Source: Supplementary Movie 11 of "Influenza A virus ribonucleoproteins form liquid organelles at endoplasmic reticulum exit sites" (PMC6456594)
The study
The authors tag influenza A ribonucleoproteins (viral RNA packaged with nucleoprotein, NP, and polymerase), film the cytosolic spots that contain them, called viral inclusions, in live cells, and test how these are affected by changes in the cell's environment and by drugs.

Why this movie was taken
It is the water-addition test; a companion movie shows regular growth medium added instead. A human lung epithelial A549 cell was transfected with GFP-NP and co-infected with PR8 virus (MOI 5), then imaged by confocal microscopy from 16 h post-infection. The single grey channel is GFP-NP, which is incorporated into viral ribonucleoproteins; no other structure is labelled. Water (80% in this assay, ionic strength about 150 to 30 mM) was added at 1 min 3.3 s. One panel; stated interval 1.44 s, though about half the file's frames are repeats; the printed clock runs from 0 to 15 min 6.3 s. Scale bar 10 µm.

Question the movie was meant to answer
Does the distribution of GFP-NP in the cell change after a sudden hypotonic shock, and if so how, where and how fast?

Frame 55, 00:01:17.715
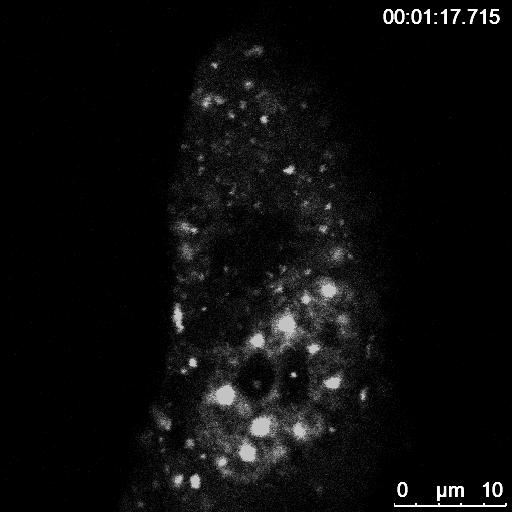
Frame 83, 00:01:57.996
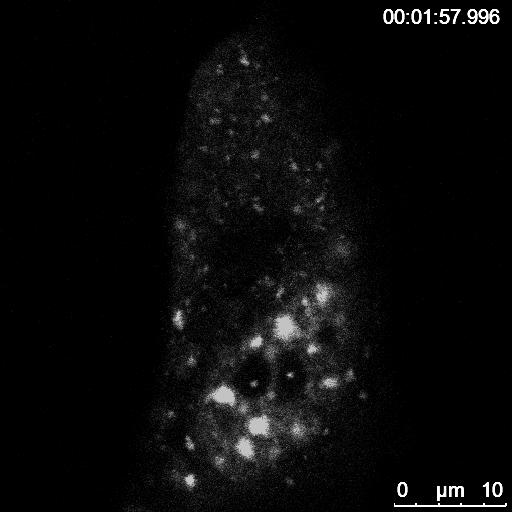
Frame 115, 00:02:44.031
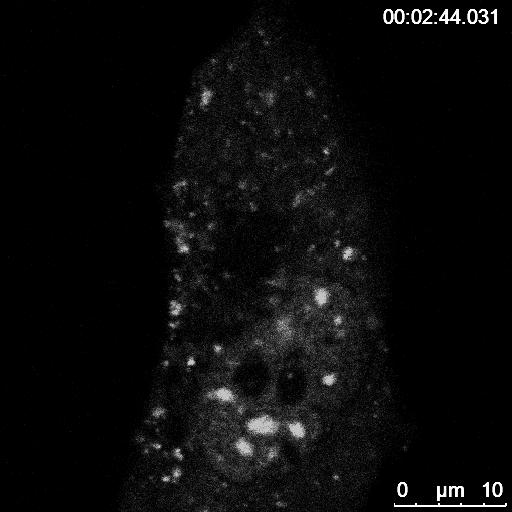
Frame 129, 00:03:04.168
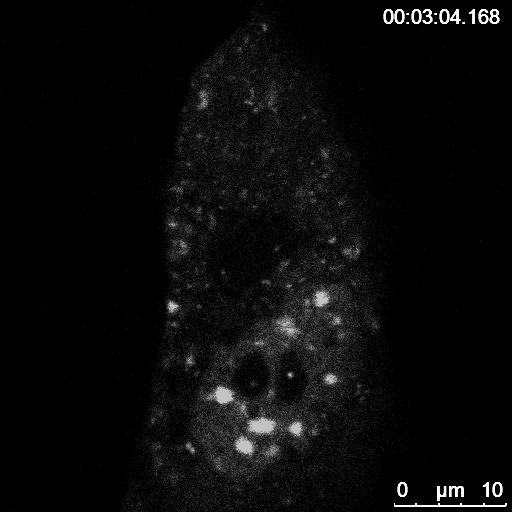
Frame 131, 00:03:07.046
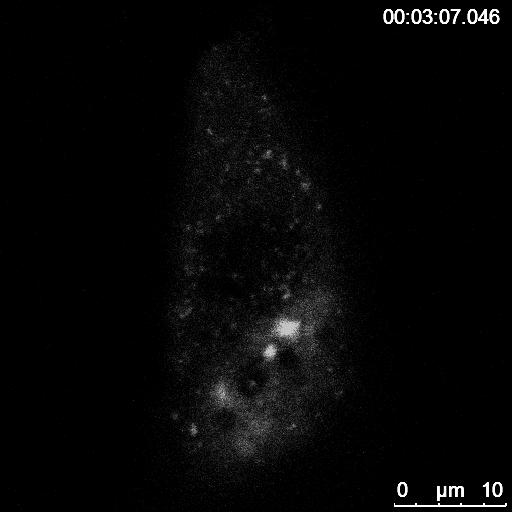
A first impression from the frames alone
The two NP populations respond on different schedules, and only the nuclear one recovers. Seen: cytosolic inclusions lose about half their share of signal by 2 min on the clock, while the large nuclear bodies keep their summed light until about 3:15. The nuclear bodies then dissolve partly and regrow, while the cytosol remains nearly smooth through 12:39. Established: small ions and water should equilibrate across nuclear pores quickly. Inference: a lag of more than a minute is hard to assign to ion entry. The nuclear bodies may be denser, larger or held by different contacts, and cytosolic inclusions may need Rab11 membranes or transport to rebuild. The background addresses only cytosolic inclusions.

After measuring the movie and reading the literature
Nuclear flu-protein spots shrink in water, then regrow
In one influenza-infected cell flooded with water, viral-protein spots in nucleus and cytoplasm began to dissolve at about the same time, with big spots lasting longest, but within 15 minutes the nuclear spots had largely grown back while the cytoplasmic ones had barely returned.

Water was added to an infected A549 cell carrying GFP-NP at about 1:03. The first reader saw cytosolic inclusions fade first and large nuclear bodies hold until 3:15, then shrink and regrow. Part of this stands, in one cell.

What could not be tested comes first. There is no DNA stain, no volume, ion or crowding sensor and no unclipped data, so cause and mechanism are open.

The cytosolic part is right. Spot light is at 41% by 2 min, 2% by 5-6 min and 1% at 10-11 min. Faint spots return from about 11 min and reach 7%, although the last step follows a refocus.

The nuclear timing is not right. Spot light is down 10% just after 2 min and 34% before 3:04. The display clips near grey 195, and nuclear spots are four times as clipped as cytosolic ones. Less clipped measures (area above grey 80, body count) fall within 20-50 s of the water.

Size is the main confound. Larger bodies last longer in both compartments. Bodies of 30-150 px, followed from frame 41, reach 75% at 82-83 s in nucleus and 81-83 s in cytosol. Against my reading, nuclear half-loss is later in 12 of 12 size-matched comparisons (two with p<0.05, uncorrected and overlapping), and from start frame 57 small nuclear bodies lag by 19-28 s even at 75%. Simulated clipping adds only 10-50 s. So the stated lag is inflated, but a real one of tens of seconds is likely.

The regrowth is the sounder part. Nuclear spot light falls to 30% and returns to 104%; area returns only to 68% and body count to 57%. The nucleoplasm dims meanwhile, its loss being about 80% of the spot gain, but total signal also rises, and during dissolution no matching rise in the nucleoplasm was seen. Swelling out of plane or bleaching may share in the fall. In a PA-GFP cell (14b) nuclear texture falls and returns while cytosolic spot number stays low; that nucleus shrinks, which may explain the rise. The one medium control shows no cycle.

The paper's main text and Fig. 3 treat cytosolic inclusions. Its peer review file asks about nuclear spots: whole-nucleus NP at 10 min was unchanged and called resistant, with slow access or other contacts suggested. That endpoint could miss a cycle. Spontaneous reassembly in continuing hypotonic medium is known for cytoplasmic MxA in A549 cells, and nuclear Mx1 bodies dissolve somewhat slowly. This is a new case of a known behaviour, seen in one cell with partial support from a second.

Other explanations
1. Nuclear NP bodies are intrinsically more stable (other partners, chromatin or RNA contacts). For: later half-loss in 12 of 12 comparisons (p<0.05 in 2), the largest tracked bodies barely drop below half, the authors' reply offers it. Against: small nuclear bodies go nearly as early as cytosolic ones; the largest are also the most clipped. 40% as main cause of the lag; compatible with a size effect.
2. Slow entry of water or ions into the nucleus. For: offered in the authors' reply; a 19-28 s lag from start frame 57. Against: nuclear area and body counts change within 20-50 s; pores pass ions fast (established). No ion sensor, so untested. 5%.
3. Focus, swelling out of plane or bleaching. For: refocus at 3:07 and 14:03; total nuclear signal falls about 40% without appearing in the nucleoplasm; the medium control also loses about 40% of spot signal. Against: bleaching cannot restore spots; nucleoli stay in view; regrowth runs over 7 min between refocus events while the dilute pool falls; control lacks the cycle. 10% as main cause of the fall and rise, more as a contributor to the fall.
4. The bodies are cytosolic, above or below the nucleus. Against: they lie inside the sharp nucleoplasmic outline around nucleoli and Fig. 3a draws the nucleus around them. No DNA stain. 7%.
5. For 14b only: the rise in texture is nuclear shrinkage. Not excluded.

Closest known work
Nearest: PMC9655878 (opened): MxA condensates in A549 cells held in moderate hypotonic medium dissolve in 1-3 min and spontaneously reassemble 7-15 min later. Same cell line and same dissolve-regrow course; a different, cytoplasmic protein and a milder shock. Left as new: the same course for nuclear influenza NP bodies, in a cell whose cytosolic NP does not recover.
PMC6456594 (source; opened): nuclear/cytosolic contrast in peer review, cycle not.
PMC11011872 (opened): MxA in oral cells (1-2 min, then 4-7 min), tied to crowding and volume recovery.
PMC7939456 (opened): nuclear GFP-Mx1 bodies dissolve in hypotonic buffer, 'somewhat slower' than cytoplasmic MxA; reassembly was shown on return to isotonic buffer; proteins differ between compartments.
PMC10154025 (opened, passages): later flu inclusion paper, 30 min shock, inclusions scored; no nuclear time course in passages read.
PMC2771073 (abstract only): slow nuclear NP mobility by FRAP.
PMC10325960 (abstract only): nuclear CPSF6 condensates in HIV dissolve under osmotic stress.

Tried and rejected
Automatic nuclear threshold leaked into cytosol; replaced by a polygon. Single-body tracks after 5 min rejected: apparent vanishing and re-nucleation at one site (near row 395, col 366) is probably a neighbour moving in as the nucleus deforms. Cytosolic excess medians in a check were empty where the baseline was zero; redone in a check. Whole-cytosol granularity in 14b carries edge gradients; replaced by eroded masks and spot counts, where CV still did not fall; its upper percentile rises from what I take to be a fixed bright feature (not checked) and was not used. Clipping alone was tested by simulation and is insufficient. The claim that nuclear loss is 'fully explained' by size was dropped: half-loss is later in 12 of 12 comparisons. Not run: size-and-compartment regression, granularity of the hexanediol movie, shrinkage correction for 14b.

